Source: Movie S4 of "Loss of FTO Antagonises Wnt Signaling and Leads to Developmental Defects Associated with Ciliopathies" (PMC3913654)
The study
The authors reduce Fto protein in zebrafish embryos by injecting antisense morpholinos at the 1-2 cell stage ("fto morphants"), and ask what the gene does in development, in Wnt signalling and in cilia. They also use Fto knockout mice and cultured cells.

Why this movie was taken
It is part of the examination of cilia in different ciliated organs of the embryo. It films the olfactory pit of an fto morphant at 48 hours post-fertilisation (hpf); Movie S3 is the matching control embryo. The caption does not say which of the two fto morpholinos (start-codon or splice-site) was used. It is a single greyscale view that looks like transmitted light, with no fluorescent marker mentioned and no labels, clock or scale bar in the frames shown. The frame interval, playback speed and pixel size are not given. The file has 1999 frames.

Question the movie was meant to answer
What do the cilia of the olfactory pit look like, and how do they move, in an fto morphant embryo at 48 hpf?

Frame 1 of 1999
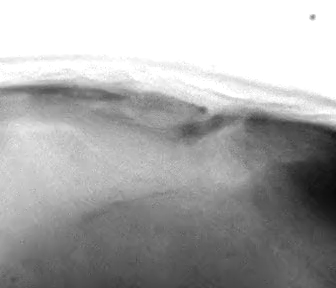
The olfactory pit is a cup of epithelium sunk into the skin at the front of the head. Its floor holds sensory neurons that carry odour-detecting cilia or microvilli. In zebrafish generally, multiciliated cells develop toward the rim, and their motile cilia beat to draw water over the neurons and wash odours away. Building these cilia requires basal bodies to dock and intraflagellar transport to extend the axonemes, while beating requires dynein motors. Fto is a dioxygenase that removes methyl groups from RNA. Knocking it down here, in a study that also examines Wnt signalling, asks whether losing it changes how the cilia are built or how they move; the matching control is a separate movie.

At this moment the morphant has an organised head surface with a shallow notch between two shoulders of tissue, the likely mouth of the pit, so some pit formation has probably occurred despite the knockdown. The very dense tissue beside it is probably the pigmented eye. The faint layers outside the skin could be out-of-focus epidermis or mounting material. I cannot resolve individual cilia in the notch, but at this contrast that does not show they are missing. One still frame also cannot reveal beating; rapid, repeated flicker confined to the pit would be the evidence.

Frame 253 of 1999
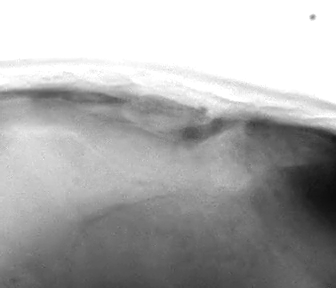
The morphant's head moves in small repeated pulses while its olfactory pit keeps its form. Skin, notch, shoulders and presumed eye sink together by about an eighth of the thickness of the lens-shaped lobe beside the notch, by much the same amount on both sides of the head. This is probably slow settling of the mounted embryo or stage drift. On top of it, the whole head dips inward and away from the eye, then springs back, near the start and at about frames 83, 148 and 227. Dips that come every 60 to 80 frames, share one shape and move all tissues at once are best explained by the heart pushing the head, although the heart is not in view.

The knob on the pit's lip stays put while the lip begins to move away from it, so it is probably dirt in the light path rather than a cell or ciliary tuft.

Motile cilia in zebrafish olfactory pits beat at about 20 cycles per second (PMC8393663), and would make the pit edge flicker from one exposure to the next. In the matching control a rippling fringe does so along the pit slit, roughly twice as strongly as the tissue around it. Here the notch fluctuates no more than tissue without a ciliated surface. Absent, short or still cilia could explain this, but so could a focal plane or viewing angle that misses the rim.

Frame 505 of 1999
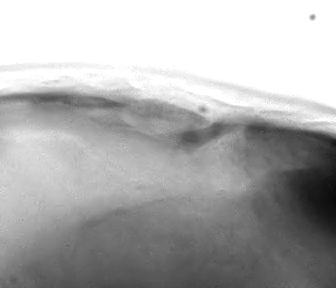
The morphant's head goes on pulsing while its olfactory pit shows no activity of its own. Skin, notch and outer layers travel together, sinking by about as much as in the last interval, and only slightly more on the side away from the presumed eye. The sinking is not smooth: at about frames 307, 385 and 463 the whole head dips inward and away from the eye and then partly recoils. Each dip is over within about 25 to 30 frames and is followed by a longer rest. This repeated cycle of a quick push and a rest fits a heartbeat better than irregular muscle twitches or steady settling alone.

The speck by the pit's lip is now clearly separate from it, and like the isolated speck outside the embryo it holds its position as the tissue moves. It is therefore probably dirt in the light path, although a particle resting in the fluid is possible.

The dense patch in the notch moves with the tissue, so it probably belongs to the pit wall. Once the shared motion is allowed for, the notch does not flicker more than the tissue around it, so no ciliary beat is detected; ciliary length cannot be judged at this detail.

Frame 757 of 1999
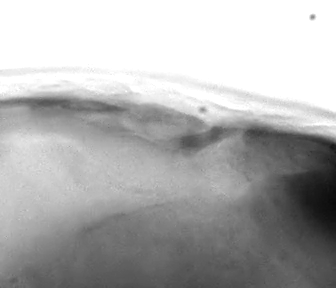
The morphant's head keeps its pulsing rhythm and the olfactory pit again shows no activity of its own. The skin, notch, lens-shaped lobe, deeper tissue and presumed eye sink together by a similar small distance. The movement reverses briefly after clear dips at about frames 535, 660 and 741. Between the first two, where another dip would be due, there is only a faint step, so either one beat was weak or exposures are missing from the file; a single gap cannot show an irregular heartbeat.

Motion shared by skin, pit and eye points to a push from outside the pit, most simply the heart, added to settling or stage drift. It does not suggest contraction or reshaping of the pit.

The dark spot above the lip stays fixed as the tissue drops farther from it, which strengthens the case that it is not part of the embryo. The lobe and the dense patch keep their positions relative to each other, so they are probably stable parts of the pit wall or rim.

No ciliary fringe is resolved and the notch flickers no more than tissue without a ciliated surface. That is a failure to detect beating in this view, not proof that Fto loss stilled the cilia.

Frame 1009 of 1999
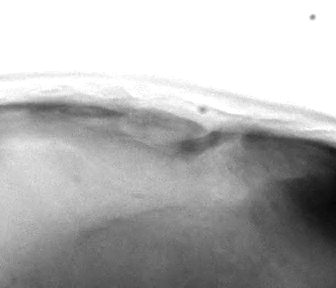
The morphant's olfactory pit remains structurally stable while the head sinks in pulses. The lens-shaped lobe, the dense patch and the band joining that patch to the far lip keep essentially the same arrangement. The head sinks a little more on the side away from the presumed eye than near it, so it is tilting slightly as one piece. Further dips and recoils come at about frames 819 and 895, in step with the earlier rhythm, and then two come unusually close together near frames 969 and 1001. That last pair could be an early beat or lost exposures; one short interval does not separate them.

Fluid movement could have offered an indirect test of ciliary function, since beating cilia at the pit rim normally sweep suspended particles past the opening. Here no free particle can be followed near the notch, and the two dark specks stay fixed as the embryo moves, so they cannot report flow.

The stronger speckle in the latest view extends across the head rather than being confined to the pit, so it is image noise, not beating. No extra flicker is found in the notch itself, so ciliary beating is undetected in this view, and ciliary length and flow remain unresolved.

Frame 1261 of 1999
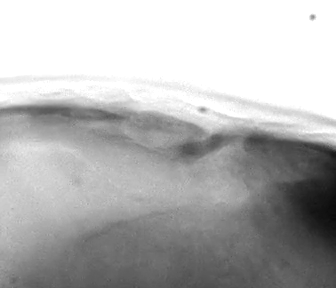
The morphant's olfactory pit again shows no activity of its own, while the head gives three more evenly spaced dips, at about frames 1083, 1165 and 1241. Each carries skin, notch and deeper tissue inward and away from the presumed eye past the fixed specks, then partly releases them. The spacing is about 19 to 21 distinct exposures. Between dips the head continues its slow sinking, which settling or stage drift still explains; the pulses themselves are most simply the heartbeat.

The lobe, the dense patch and the band to the far lip keep their arrangement. The lobe's lower border is now easier to separate from the tissue beneath, but a deeper tissue boundary sharpens as well, so a small focus change or less noise is more likely than growth or swelling of the lobe.

The pit's stable shape says little about its cilia. Zebrafish ift88 mutants that lack cilia still have olfactory pits (PMC7952648), because placode cells can shape the pit without them. A well-formed pit after Fto knockdown is therefore compatible with normal, short or motionless cilia. No fringe or localised flicker stands out at the rim.

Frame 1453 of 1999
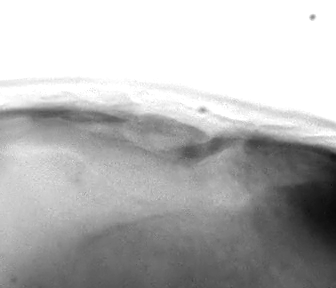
The morphant's head pulses twice more, at about frames 1315 and 1387, and a further dip is beginning as the interval ends, while the olfactory pit still shows no activity of its own. The lobe, the dense patch and the band to the far lip keep their arrangement as skin and pit sink a little further, by nearly the same distance on both sides of the head.

A faint spot that seems to lie in the paler tissue beneath the skin stays in place while the surrounding tissue moves past it. It is therefore probably dirt in the light path, not a cell, and its apparent shift relative to the skin is not cell migration. The grainier texture in that paler tissue lies well away from the pit opening and is probably image noise.

The pulse also gives a rough clock. If it is the heart, which has been measured at about 2 to 3 beats per second around this age (PMC8589177), some 19 distinct exposures per beat means roughly 40 to 55 exposures per second. At that rate cilia beating about 20 times a second would be sampled only two or three times per stroke. That is too few to draw a stroke but enough to make the rim flicker, and no such flicker stands out here.

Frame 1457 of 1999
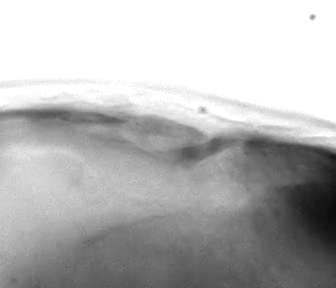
The morphant's head is caught in another dip, while the olfactory pit itself does nothing visible. Over these few frames the skin, lobe, dense patch and band to the far lip move together inward and away from the presumed eye, and the inward shift is almost twice as large on the side away from the eye. This arrives about 70 frames after the last dip, on the established rhythm, so it is probably the next heartbeat. Part of the size of the step comes from the earlier view, whose exposure sits slightly back along the drift and closely resembles one from a few exposures before; it is probably out of sequence.

These views are one distinct exposure apart, close enough for a strong ciliary beat to have changed the pit mouth. Instead, the grain changes most in the skin and paler tissue away from the pit, as expected of shared motion and compression noise rather than motile cilia. A single pair cannot rule out beating, since two exposures can catch cilia in the same phase.

The lobe's lower border looks cleaner almost at once, far too fast for growth. The similar sharpening I noted earlier may therefore have been image quality rather than a focus change.

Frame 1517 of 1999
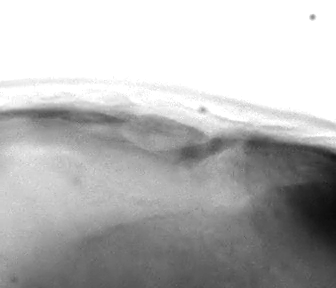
The morphant's head relaxes after its dip, while the olfactory pit shows no activity of its own. Skin, lobe, dense patch and the band to the far lip recoil outward and back toward the presumed eye over roughly the first twenty frames. They then rest together before sinking slightly again. A quick push followed by this slower return and rest is the same cycle as before, and fits the heart moving the head. The last view is almost a copy of an exposure from about 40 frames earlier, so it is probably an old exposure out of sequence and should not be read as a fresh outward movement.

The borders of the lobe and dense patch look softer again, and the grain in the paler tissue comes and goes around a faint spot that stays put. This reversal supports image quality, rather than growth or remodelling, as the cause of the earlier sharpening.

A still epithelium does not imply still cilia, because beating moves the fluid above the cells far more than the cells themselves. With no ciliary fringe, local flicker or drifting particle at the pit mouth, no beat is detected here, and the effect of Fto loss on these cilia remains unresolved.

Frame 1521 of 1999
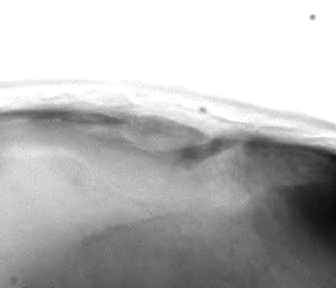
The morphant's olfactory pit did nothing of its own over these few frames: the lobe, the dense patch and the band to the far lip keep their arrangement, while all of them step slightly inward together with the skin and presumed eye. This step is not an embryo movement to interpret. The earlier view nearly repeats an exposure from about 40 frames before, so the head simply reappears at its proper place along the slow drift. The grain in the paler tissue and the cleaner lower border of the lobe change with it, so different exposures, and the compression of each, explain them better than any change in the cells.

Age also matters here. In zebrafish, motile cilia of the olfactory pit have been described from about 48 to 72 hpf (PMC8393663), and the matching control at 48 hpf already shows a rippling fringe along its pit. A real lack of beating in the morphant would therefore be abnormal for its nominal age, but morpholino injection can delay development, so delay would still have to be separated from a specific ciliary defect. No ciliary fringe or local flicker stands out at the rim in this view.

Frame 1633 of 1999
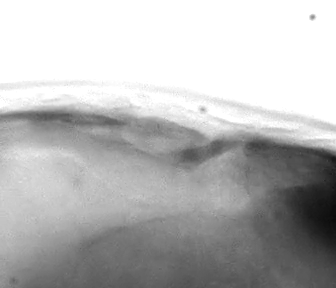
The morphant's head gives two more dips, at about frames 1537 and 1611, and the olfactory pit still shows no activity of its own. The lobe, the dense patch and the band to the far lip keep their arrangement through both, and between them the head sinks very slightly further, by almost the same amount on both sides. The pale arc bordering the deeper tissue moves with the skin, while the faint spot beneath it stays put. Skin and deep tissue are therefore moving as one unit, as expected of a whole head pushed from elsewhere, probably by the heart, and not of an epithelium bending or contracting.

The spacing of about 18 to 19 distinct exposures matches earlier dips, so the rhythm is steady. This regularity makes isolated muscle twitches or stage bumps poor explanations.

The dense streak in the skin beside the lobe also keeps its shape, so nothing suggests cell rearrangement near the pit. The changing grain follows no cell border and is not concentrated at the pit mouth, so it offers no evidence of beating. Ciliary length after Fto knockdown remains unresolved, and no motility is detected.

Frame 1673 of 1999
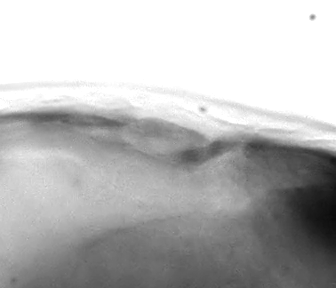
The morphant's head begins another dip at the end of this interval, moving inward and away from the presumed eye, while the olfactory pit shows no activity of its own. The lobe, the band to the far lip and the skin move together and keep their arrangement, as in the earlier dips that are probably heartbeats. Twice before this, at about frames 1637 and 1669, the whole head appears farther outward for a single exposure and is back in the next. In both cases its position and slight tilt match those it had roughly 100 frames earlier, so these are probably old exposures out of sequence and not twitches.

The dense patch looks more broken into two parts at the end, but its outline and position hold and its texture varies between neighbouring frames, so this is probably image quality rather than cells separating.

Where a beat is expected also matters. In zebrafish generally, flow is driven by multiciliated cells at the rim, whereas the sensory neurons' cilia in the centre mainly detect odours and do not beat (PMC8393663). A quiet pit floor would therefore be unsurprising even in a normal embryo; the informative site is the rim, where no fringe or local flicker can be resolved here.

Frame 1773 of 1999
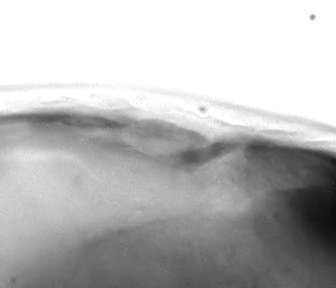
The morphant's head completes one dip near frame 1685 and makes another near frame 1753, while the olfactory pit shows no activity of its own. The skin, lobe, dense patch and deep-tissue boundary move together past the two fixed specks each time and end very slightly lower. The head is therefore still settling between what are probably heartbeats, and the epithelium is not reshaping. The dense patch, which looked split in two at the last note, now reads as a softer, more continuous band, which supports image quality rather than cells separating.

No fringe, local flicker or drifting particle can be made out at the rim, so no beat is detected. Incomplete knockdown adds a further caution: in zebrafish generally, a splice-blocking morpholino spares maternal transcripts that are already spliced, and neither type removes protein already made. If some Fto remains, any ciliary defect could be partial, such as fewer, shorter or weakly beating cilia. A beat as strong as the control's, or about half as strong, should have stood out from the noise at the notch; one a quarter as strong might not.

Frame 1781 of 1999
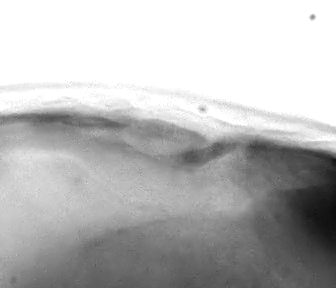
The morphant's head appears farther outward for a single exposure, at frame 1777, and is back in place by the next, but this is probably not a movement of the embryo. Skin, lobe, dense patch, the pale arc and presumed eye are all displaced by about a seventh of the lobe's thickness, while the two specks stay fixed. In that one exposure the head's position, tilt and fine texture match those it had near frame 1480, well back along the slow settling. An old exposure out of sequence explains all of this at once; a twitch would have to reproduce an earlier posture exactly and vanish within one exposure.

The event also differs from the regular dips in every way. Those carry the head inward, build and fade over several exposures and recur, whereas this points outward and has no onset or decay. It therefore says nothing about muscle or heart, and does not weaken the reading of the dips as a probable heartbeat.

The pit keeps its shape, and no fringe or flicker confined to the rim stands out, so no ciliary beat is detected after Fto knockdown in this view.

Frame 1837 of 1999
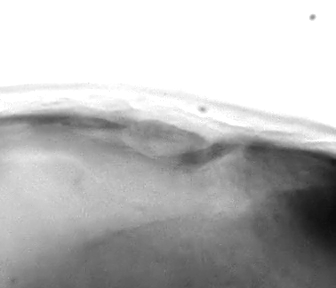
The morphant's head dips once more, near frame 1829, and the olfactory pit again shows no activity of its own. The skin, lobe and dense patch move together inward and away from the presumed eye, recoil within a few exposures, and end slightly lower relative to the two fixed specks. The lobe and the band to the far lip keep their arrangement. The dip follows the one near frame 1753 by about 19 distinct exposures, so it keeps the rhythm that is probably the heartbeat.

This dip shows how a real movement of the head looks at this sampling: it builds and fades over several exposures and shifts the head both inward and sideways. The pit is carried along without lasting deformation, as expected if the tissue moves as one piece.

The changing grain lies mostly in the paler tissue away from the pit mouth, and no fringe or local flicker stands out at the rim. Ciliary length after Fto knockdown remains unresolved, and no beat is detected.

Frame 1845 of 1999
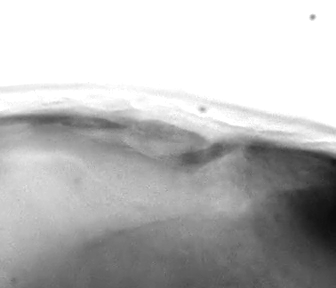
The morphant's head again appears farther outward for one exposure, at frame 1841, and is back in the next. Skin, lobe, dense patch, deeper tissue and presumed eye are all displaced past the two fixed specks by about a seventh of the lobe's thickness, and the pit keeps its shape. As at frame 1777, the displaced view resembles the head as it stood about 300 frames earlier, here near frame 1541, in both position and fine texture. It is therefore probably another old exposure out of sequence and not a second twitch.

The two jumps lie 64 frames, or 16 distinct exposures, apart. That is near the spacing of the regular inward dips, so it would be easy to take the jumps for the pulse itself. They are not: this one falls during recovery from the dip near frame 1829, points the opposite way and lasts only one exposure.

A misplaced exposure could also be mistaken for ciliary activity if only a few views were compared. Once it is set aside, no fringe or independent flicker stands out at the rim, so no beat is detected after Fto knockdown in this view.

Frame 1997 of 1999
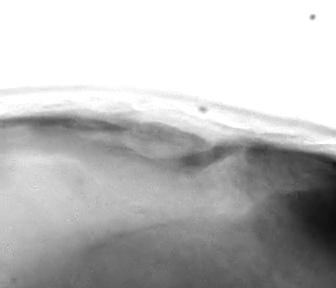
The morphant's head continues to settle and pulse through nearly the end of the movie, and the olfactory pit shows no activity of its own. Skin, lobe, dense patch and the pale arc beneath the skin sink past the fixed specks, slightly more on the side away from the presumed eye, so the head is tilting a little as one piece while the pit keeps its shape. A clear dip comes near frame 1953. The gap since the last clear one is longer than usual, with only weak steps between, so a beat was weak or exposures are missing; the file's out-of-order exposures make the second plausible.

Over the whole movie about 25 such dips recur, mostly 18 to 21 distinct exposures apart. That makes a heartbeat by far the simplest source, and gives evidence that the embryo was alive while filmed.

Taken together, the views show a structurally stable pit after Fto knockdown and no detectable ciliary fringe, beat or particle flow at the rim. In the matching control, a rippling fringe stands out clearly along the pit slit by the same comparison. The difference is real between the two movies, but the control's pit is seen face-on and the morphant's apparently in profile, so it may reflect what each view brings into focus as well as what the cilia do.

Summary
The olfactory pit is a sensory epithelium whose central neurons detect odours. In zebrafish generally, motile cilia on multiciliated cells near the rim drive water across it. This fto morphant, at 48 hpf, has a notch that is probably the pit mouth, with a lens-shaped lobe and a dense patch joined by a band to the far lip. These structures keep essentially the same arrangement from frame 1 to 1997, so the pit shows no contraction or remodelling. The head sinks past fixed specks by about the thickness of the lobe, slightly more on the side away from the presumed eye, probably through settling of the mounted embryo or stage drift. On top of this, the whole head dips inward and sideways and springs back about 25 times, mostly every 18 to 21 distinct exposures (about 75 frames), probably pushed by the heart. The sudden outward jumps at frames 1777 and 1841, and smaller ones at 1517, 1637 and 1669, each last one exposure and match much earlier views, so they are probably exposures out of sequence. No ciliary fringe, local flicker or particle flow is detected at the rim. The frame interval is not given.

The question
In this view, no beating cilia can be detected in the morphant's pit, and their length cannot be judged. After allowing for head motion, the notch fluctuates from exposure to exposure no more than tissue without a ciliated surface, in every part of the movie. The same comparison in control Movie S3 finds a fringe along the pit slit that ripples throughout, about twice as strongly as its surroundings. A beat half as strong as the control's would have stood out in the morphant's notch; one a quarter as strong might have been lost in noise. Absent, short, still or weakly beating cilia are therefore all possible. So are normal cilia out of focus, because the control's pit is seen face-on and the morphant's apparently in profile, and because the notch is only probably the pit. This is one embryo per condition. Matched views with the rim in focus, in several embryos, would decide it.

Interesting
The regular dips are probably the heartbeat; I am fairly confident, although the heart is out of view. At the 2 to 3 beats per second measured around this age (PMC8589177), they imply roughly 40 to 55 exposures per second and a recording of about 9 to 13 seconds, unless Fto loss slowed the heart. Filming the heart and head together at a known rate would test this.

If the control was filmed at a similar rate, its strongest fast ripple, near 0.39 to 0.46 cycles per exposure, would be about 16 to 25 beats per second, in the range of the roughly 20 Hz reported for zebrafish olfactory cilia (PMC8393663). Confidence is low, because beats this fast are sampled barely twice per stroke and the control's rate is unknown. Filming at several hundred frames per second would settle it.

The notch, lobe and dense patch persist together, so pit formation probably occurred despite reduced Fto. This says little about cilia, since zebrafish lacking cilia still have olfactory pits (PMC7952648). Labelling neurons, acetylated tubulin and basal bodies in morphants, controls and fto mutants, with Fto protein measured, would show whether cilia are missing, short or present but still.

